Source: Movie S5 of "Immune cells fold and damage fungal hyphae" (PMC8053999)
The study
The authors film macrophages of several types (mouse primary cells, mouse cell lines and human cells) together with the fungus Candida albicans, and examine how the immune cells and the fungus interact over several hours.

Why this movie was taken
It is part of the basic description across macrophage types, and is the human example. Macrophages derived from blood monocytes of healthy volunteers were mixed with live wild-type C. albicans (clinical isolate SC5314), added as yeast cells at a ratio given as 3:1. No drug treatment is described. It is a single grey transmitted-light view; no cell wall stain was used, so no colour reports a marker. The methods give a 20x objective and one image every 2 min; the movie covers about 360 min in 181 frames. No clock or scale bar is visible in the frames supplied. The black strips at left and right are empty borders.

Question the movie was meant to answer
How do human macrophages and live C. albicans cells behave towards each other over about six hours, and what happens to the shape and position of each?

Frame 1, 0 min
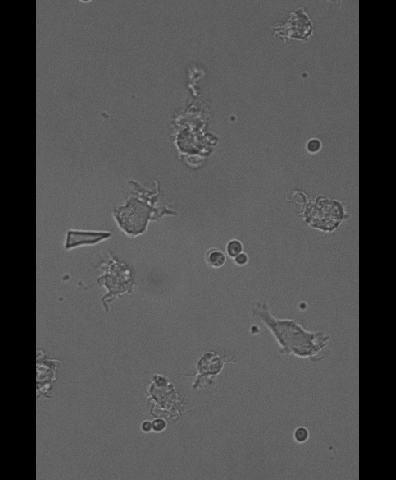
Human monocyte-derived macrophages here share a dish with live *Candida albicans*, a fungus that grows as budding yeast and can switch to filamentous hyphae. From other work, macrophages recognise fungal wall mannans and β-glucans through receptors such as dectin-1, wrap actin-driven membrane around the yeast, and enclose it in a phagosome that matures and acidifies. At body temperature in serum-like medium, engulfed yeast often germinate anyway, and the growing hypha can stretch, fold or pierce its host. The experiment asks how this contest plays out in human cells: who is captured, who grows, and what each does to the other's shape.

At the start, the macrophages are adherent and look active. Most extend ruffles and fine protrusions, and one is elongated with a tapered end, suggesting polarity, though a single frame cannot show migration. The fungus is still in yeast form: smooth, round, refractile cells, some in unequal pairs that are probably mother and bud, with no hyphae visible. Several yeasts lie free, while one pair touches the ruffled edge of a macrophage. That same macrophage holds a dark round body at its opposite end, possibly a yeast already engulfed, but without a wall stain, a vacuole or an overlying yeast remains possible.

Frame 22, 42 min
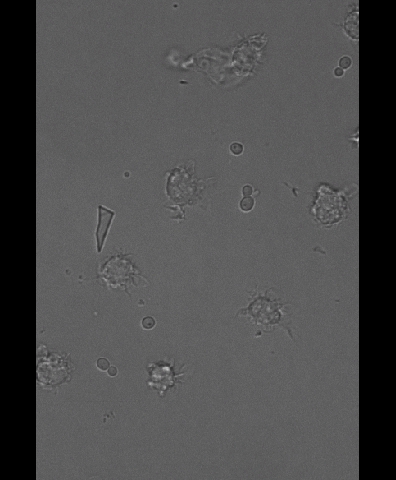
The macrophages are searching rather than capturing. They keep rebuilding their actin-rich edges, and no clear engulfment is visible. The central macrophage swings its ruffles from one side to another, bringing them beside a budded yeast pair around 28 min before they turn away. The uppermost macrophage, by contrast, spreads a broad veil and travels about two body lengths with a tail behind it. The tapered macrophage loses its polarity, ending rounded with protrusions all around.

*Candida* has no motility, so medium flow probably carries the free yeasts, which drift several cell diameters, and chance may set many early encounters. Touch is not enough for uptake: the pair resting against a macrophage at the start separates from it by 14 min and apparently stays free. Receptor engagement there was probably too brief or weak to close a phagocytic cup. The yeasts remain essentially round, without clear hyphae; a tiny projection beside the central pair could be an early germ tube or debris.

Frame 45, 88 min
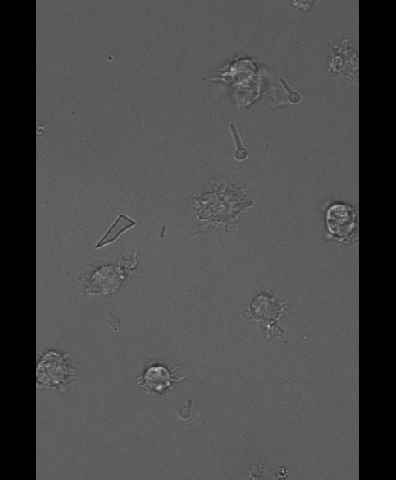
The contest has started in earnest: macrophages now capture fungi just as *Candida* switches to filamentous growth. The budded pair beside the central macrophage is already germinating when caught, because its tiny projection lengthens into a clear tube by 46 min and the host covers both cells by 48 min. The macrophage then elongates with a long protrusion, and the two round bodies travel with it, which supports uptake rather than overlap. By 88 min a dark-edged, elongated structure lies in that cell, possibly the tube growing on inside a phagosome, though a membrane fold is equally plausible.

The free yeast above it shows a germ tube by 50 min that lengthens steadily to roughly two yeast diameters while the mother cell stays the same size. This fits polarised secretion and wall synthesis at the tip, probably triggered by warmth and medium.

Germination does not prevent capture elsewhere either. A yeast whose tube points at the left macrophage is lost to view when that cell extends over it between 76 and 80 min. The pair that had separated from the lower macrophage also sprouts, and the far-left macrophage stretches over it at 70 min; round bodies then lie inside that cell. By 88 min the uppermost macrophage reaches a veil to another germinated cell, without visible enclosure.

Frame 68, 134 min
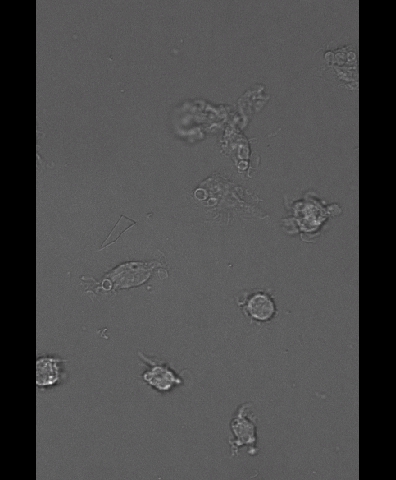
The macrophages are now clearing the free fungus, and germ tubes do not protect it. The free *Candida* above the central macrophage keeps extending its tube, to roughly three yeast diameters by 118 min. The uppermost macrophage comes up to the tip at about 122 min and hovers there; then, between 128 and 130 min, it runs along the whole filament, with the mother yeast at its far end. This suggests uptake from tip to base, probably by actin-driven membrane advancing along the wall; complete closure cannot be judged.

The lower macrophage reaches a short-tubed yeast at 98 min and covers it within 2 min, then returns without leaving it behind. The germinated cell touched by the uppermost veil at 88 min instead swings toward the upper-right macrophage and disappears there between 118 and 126 min; round bodies inside that cell support capture.

Round bodies in the left and central macrophages strengthen the earlier case for uptake. From about 122 min the central cell also draws out a tapering arm away from its round bodies. It could sheathe a growing hypha or be plain host protrusion, so intracellular growth stays unresolved.

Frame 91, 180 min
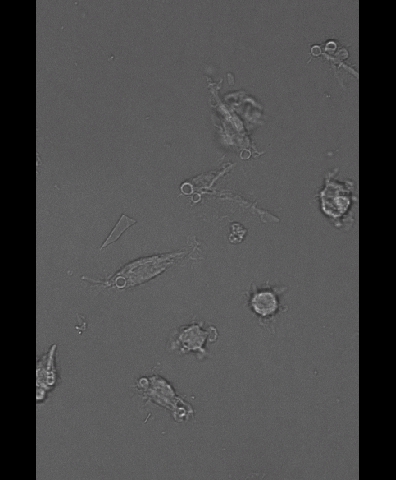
The balance is shifting: *Candida* inside macrophages is probably now growing as hyphae, with the hosts stretched around it. The clearest case is the central macrophage. Its tapering arm straightens from about 136 min, a second straight arm stands beside it by 146 min, and by 180 min the pair forms a V, the longer arm about six yeast diameters. Their straightness and origin at the yeasts suggest that mother and bud each made a hypha, which largely settles the earlier doubt about growth in this cell. The host is reduced to thin material along and between them; whether its membrane is intact cannot be judged.

The left macrophage lengthens into a spindle with its yeast near one end, consistent with a hypha inside, though its own migration machinery could do the same. The lower macrophage, which took up a short-tubed yeast, also elongates from about 144 min with that yeast at one end. The upper-right cell shows three round bodies with straight arms. The rounded macrophage without an obvious yeast only ruffles in place, so elongation is not universal.

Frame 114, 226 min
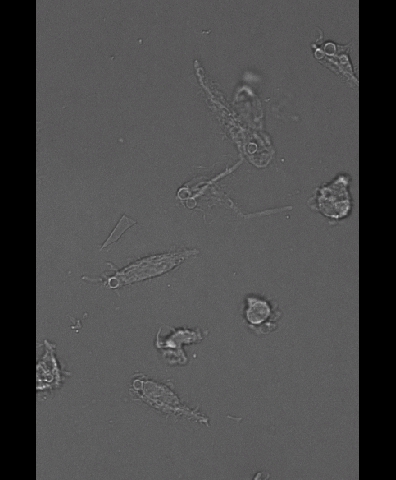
The central macrophage's longer hypha bends sharply, most likely because the host is folding it. The arm stays straight until 210 min; by 218 min it has a kink of roughly 45-50°, with its distal segment, more than three yeast diameters long, swung over as one straight piece. Tip growth is far too slow to rebuild that length in 8 min, so this is mechanical bending. Thin host material covers the arm up to the kink, while the outer part looks bare, suggesting partial engulfment. In other work, macrophages fold hyphae with actomyosin, often at septa; no septum or force is visible here, and a passive pull is possible.

Growth continues elsewhere. The central cell's other hypha lengthens to reach the uppermost macrophage, which is itself stretched further and now extends a lobe past its yeast, making fuller enclosure likelier. The lower macrophage tapers away from its yeast, and the left one narrows to a blunt point, both consistent with internal hyphae. The rounded macrophage without an obvious yeast remains compact.

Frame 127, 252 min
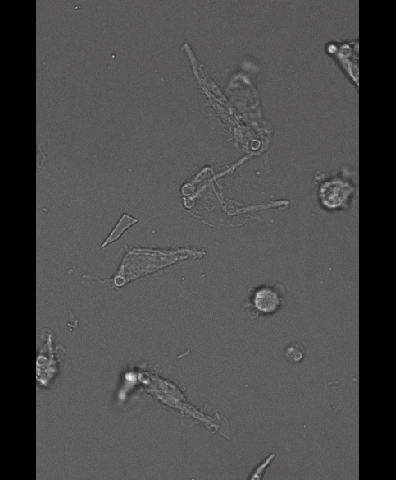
The central macrophage's folding of its hypha is progressing. The original kink has tightened from roughly 50° to 75°. The turn nearer the yeasts, already broad at 226 min, sharpens to about 110°, leaving the filament Z-shaped. This folded filament runs from the mother yeast; the bud's hypha still leaves almost straight toward the uppermost macrophage. A thin curved host edge now spans the space beneath the fold, so the macrophage is still spread there and probably pulling. The outer segment lengthens by nearly one yeast diameter, so folding has not stopped tip growth.

The left macrophage turns from spindle to wedge after about 238 min, with straight edges running from its yeast to a new corner and on to its tip. A hypha folding inside would explain this, but so would taut membrane. The uppermost macrophage lengthens by about 1.5 yeast diameters while its yeast barely moves, which fits continued hyphal extension.

A motile macrophage crawls to the lower cell's yeast end, makes contact by 240 min, then stays there, drawing up into a compact, raised shape. Chemoattraction is possible, as is chance; no fungal transfer is visible.

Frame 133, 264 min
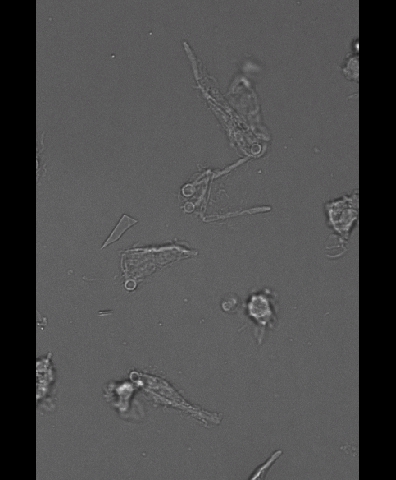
Folding is now tightening in two macrophages, so it is no longer peculiar to one cell. In the central macrophage, the mother's hypha has its middle segment swung back toward the yeasts, mostly after 256 min. This closes the turn near the yeasts toward a hairpin and the outer one from roughly 105° to 75° between segments. The outer segment is drawn inward while it keeps lengthening, so this is bending rather than loss of hypha. The bud's hypha starts to fold too: its base swings up, giving a bend of about 35° where it was nearly straight at 252 min. Host contraction is the likeliest cause, although the spread edge seen at 252 min is no longer clear.

The left macrophage brings its yeast and tip closer together, sharpening its corner from about 100° to 75°. Paired parallel contours along the two straight sides now look like hyphal walls, favouring a folded internal hypha over taut membrane alone.

At the lower cell, the visiting macrophage spreads ruffles over the yeast end at 260-262 min, then shifts aside, leaving the yeast with its original host. This looks like probing without transfer. The rounded macrophage still only ruffles as a small granular body drifts past uncaptured.

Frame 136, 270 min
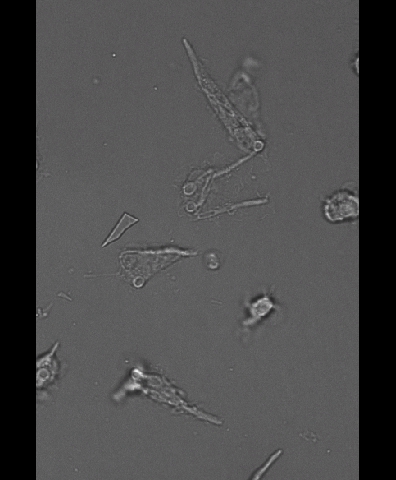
The left macrophage is still folding its probable hypha. Its yeast holds nearly still until 268 min, then swings inward by about two-thirds of a yeast diameter within 2 min while the far tip stays put, narrowing the corner from roughly 75° to 60°. The straight side between yeast and corner has become a rounded, fringed host margin, so the cytoplasm now bulges beyond the fold. The short arm can no longer be traced clearly, and its bending is inferred from the yeast's displacement. Actomyosin contraction would fit, but no force is visible.

In the central macrophage, the outer segment of the mother's hypha shifts and tilts only slightly toward the bud's hypha, so the Z-shaped fold is being held with little tightening.

The visiting macrophage returns to the lower cell. After rounding up at 268 min, it stretches over the yeast end by 270 min with a tail behind it, so the earlier withdrawal was not final. The yeast stays with its original host. The granular body drifts to just off the left macrophage's tip without being captured.

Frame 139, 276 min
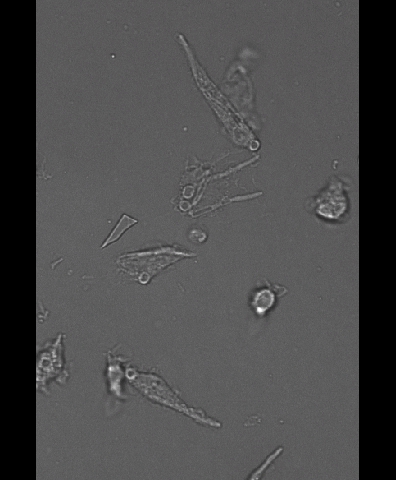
The left macrophage is still closing the fold in its probable hypha, now steadily rather than in a jump. The yeast swings another two-thirds of its diameter toward the long arm while the far tip barely moves, narrowing the corner from roughly 60° to 40°. Such hinge-like closure fits sustained actomyosin contraction by the host, although the short arm is still hard to trace and no force is visible.

In the central macrophage, the two yeasts draw closer until they nearly touch, and the outer segment of the mother's hypha moves inward with little change in angle. The fold is being compacted more than bent further. Fine protrusions and granular material beside the upper yeast suggest the host is still active. The bud's hypha, bent by about 40° near its base, loses contact with the uppermost macrophage by 276 min: its tip drops away by about half a yeast diameter while that cell shifts slightly and its lobe thins. Any attachment was weak.

The visiting macrophage crosses the lower cell's yeast end at 272 min, then withdraws beside it. The yeast again stays with its host, so probing has still not led to transfer.

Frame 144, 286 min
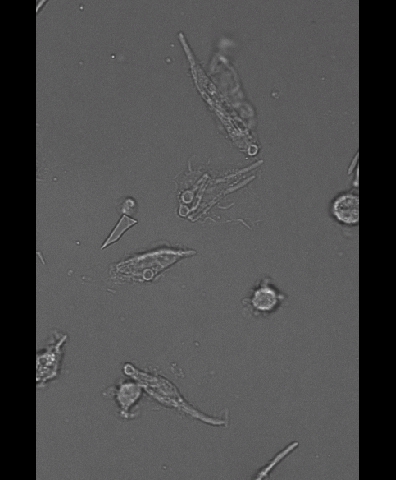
The central macrophage resumes folding its hypha. Held nearly steady earlier, the outer segment swings about 15-20° toward the other hypha, mostly after 280 min, and by 286 min the two lie almost parallel with roughly half the previous gap. The segment moves as a stiff piece without obvious shortening, so host traction is likelier than growth. Fine branched threads now lie on the side it has left; they may be retraction fibres or new protrusions, and suggest the host still grips the dish.

The left macrophage adds little bending. Its yeast moves in by about half a diameter and now sits inside the margin, so the host is mainly drawing the fold into its cytoplasm.

The visiting macrophage leaves the lower cell's yeast but keeps a narrow contact with the host's flank, stretching away by 280-282 min and then rounding up beside it. It seems to adhere to its neighbour, with the yeast still untransferred. The granular body drifts past the left macrophage, again uncaptured.

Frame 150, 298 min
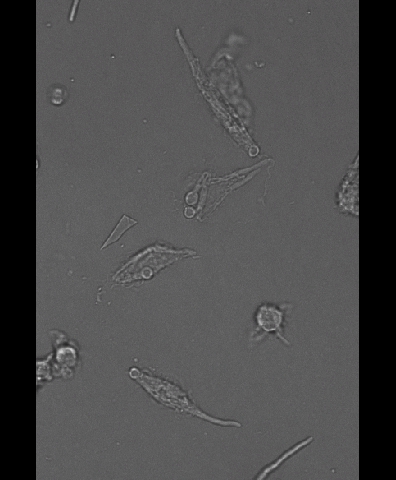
The central macrophage now folds both of its hyphae, while other hosts stay stretched. The base of the bud's hypha swings up against its outer part, deepening that bend from about 40° to 55°. The folded outer segment of the mother's hypha tilts a little further toward it, leaving the two tips about one yeast diameter apart. The threads on the vacated side largely disappear, suggesting that the host has withdrawn or lost those contacts.

The left macrophage holds its yeast almost still, but its long side, nearly straight at 286 min, develops a bend of roughly 25° more, mainly after 290 min. A second fold in the hypha would explain this, though host reshaping could contribute. Its rear margin narrows and leaves small fragments, probably retraction remnants.

The uppermost and lower macrophages instead each lengthen by about three-quarters of a yeast diameter without folding, consistent with continued tip growth.

The visiting macrophage detaches by 288 min and crawls to the granular far-left macrophage, reaching it by 298 min. Its repeated probing therefore ended without taking the yeast.

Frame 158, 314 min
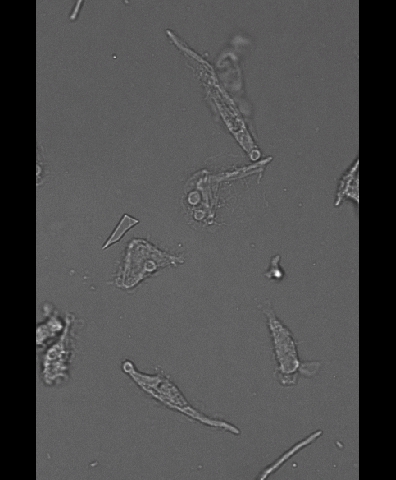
The left macrophage now clearly folds the long arm of its probable hypha. The bend that appeared after 290 min tightens steadily from roughly 130° to 80-90°, drawing spindle into triangle while the yeast moves slightly inward. This supports a second hyphal fold over simple host reshaping, probably through actomyosin contraction.

The central macrophage adds a third bend to the mother's hypha. The outer segment, nearly straight at 298 min, kinks by about 45° at 302-308 min, so its far part now lies alongside the bud's hypha and its near part turns back beside the yeasts. The bud's hypha meanwhile bends to about 70° near its base. By 314 min a rounded margin encloses both yeasts and fine protrusions radiate around them, so the contacts lost by 298 min were a local retraction.

The uppermost macrophage's filament, still nearly straight at 308 min, bends about 20° by 314 min, perhaps the start of folding there. The lower cell stays extended.

The rounded macrophage without an obvious yeast polarises from about 304 min, crawling roughly a body length behind a ruffled front with a tapered tail. Elongation alone therefore does not prove an internal hypha.

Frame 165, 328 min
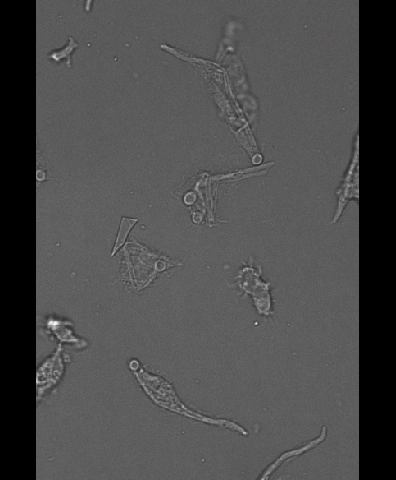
The uppermost macrophage is now folding its hypha, and its slight bend deepens steadily from roughly 20° to 50° while the outer segment keeps its length. Granular host cytoplasm lies inside the angle, where actomyosin contraction could draw the two segments together, though no force is visible.

The left macrophage tightens its second fold from about 80° to 55°. The middle segment swings under the outer one, carrying the yeast about one diameter toward the far tip.

The central macrophage also folds further. The third bend in the mother's hypha sharpens to about 75°, closing its middle and outer parts into a tight hairpin beside the bud, and the bend in the bud's hypha nears a right angle. Both outer ends lie parallel. The lower cell remains extended and barely lengthens.

The rounded macrophage that polarised reverses at about 320 min: its former tail spreads into a ruffled front, and it crawls back past its starting point before slowing and shortening, so nothing here holds it to one target. A small tailed body crosses between the central and left macrophages, changing shape as it travels; it is probably a fast amoeboid leukocyte.

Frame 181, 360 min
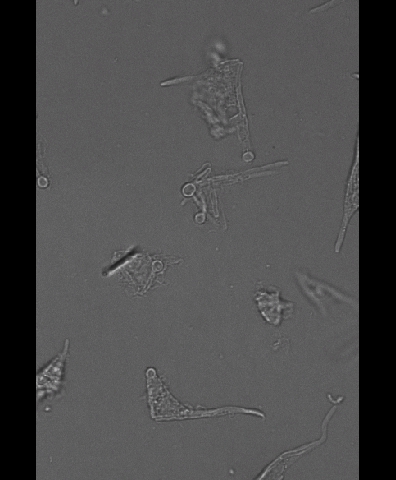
The lower macrophage finally folds its probable hypha, so its long extended state was a prelude rather than an exception. Its bend tightens from roughly 140° between segments to 120° by 350 min, then snaps to about 90° after 354 min. The sharp corner supports a stiff internal filament, and granular cytoplasm fills the angle behind a taut, concave edge, consistent with actomyosin contraction.

The uppermost macrophage folds further, from about 130° to 80°, while its yeast shifts little. Its cytoplasm and ruffles move to the concave side, probably bringing contractile material to where it can pull the segments together.

In the central cell the tight hairpin in the mother's hypha comes apart: from 336-340 min its two limbs end separately and bluntly, about one yeast diameter apart by 360 min. The filament has probably snapped at the fold, though a thin unresolved link is possible. Macrophages in other work fracture internal filaments at septa (PMC11482207). Both outer ends move forward by about one yeast diameter, largely together, so sliding may contribute as well as growth.

The left macrophage holds its folds, although a flat fragment, probably debris, partly hides them. After six hours these human macrophages have captured, bent and probably broken germinating *Candida*, but killing is not shown.

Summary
Human macrophages capture *Candida* by crawling and wrapping actin-rich membrane around it, while the fungus counters by germinating. At 0 min the fungus is round yeast beside ruffling macrophages, and early touches fail to hold. From about 44 min yeasts form germ tubes. Between about 46 and 134 min the macrophages take up, or at least cover, several fungi, most of them already germinating.

Growth continues after capture. By 146 min the central macrophage's mother and bud bear a straight hypha each, and by 180 min the left host is a spindle; by 298 min the uppermost and lower hosts are long and thin. Hosts then bend what stretches them: the central one its mother's hypha from about 214 min and its bud's hypha from about 256 min, the left from about 240 min and again after 290 min, the uppermost from about 314 min and the lower between 328 and 360 min. Whole segments swing within minutes without shortening, so bending is mechanical, probably driven by actomyosin. After 336 min one hairpin in the central cell apparently breaks. Macrophages without visible fungus mostly stay compact, although one polarised, crawled and turned back.

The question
The movie answers this partly, and clearly for shape. *Candida* changes from yeast (0 min) to hyphae (180 min), and macrophages move to reach it, then elongate around it. They go on to fold it: sharp corners appear in the central and left cells at 264 min, both central hyphae are bent by 298 min, a further left-cell bend is visible then, and the uppermost and lower cells are angled at 360 min. Fungus-bearing hosts travel little late on, while fungus-free macrophages still roam.

The movie does not show whether phagosomes close, whether hyphae are killed, which host force acts, or how common folding is. Without stains, the internal filaments of the left and lower cells remain inferred, and the apparent break is not proven.

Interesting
Bends form sharp corners between straight segments (264 and 360 min), and the tightest one later separates into two blunt ends (from 336-340 min). Both suggest weak points, perhaps septa; other work describes macrophages fracturing internal filaments at septal junctions (PMC11482207). The corners are clear, the break likely, their cause uncertain. Septum staining could map bends and breaks, and myosin inhibitors could test the force.

The outer segment of the central cell's mother hypha grows from about 3.5 to 7 yeast diameters between 218 and 328 min, while it is being folded. Folding therefore does not stop that tip, perhaps because the host covers it incompletely. I am fairly confident. Measuring tip speed before and after bending, with an outside-only wall stain and a viability dye, would show whether covered tips behave differently.

A raised, out-of-focus body lies along the uppermost host at 180, 264 and 298 min, before folding. It could be a second macrophage helping, or part of the same cell. Confidence is low. Mixing macrophages labelled with two membrane dyes and imaging in three dimensions would tell.

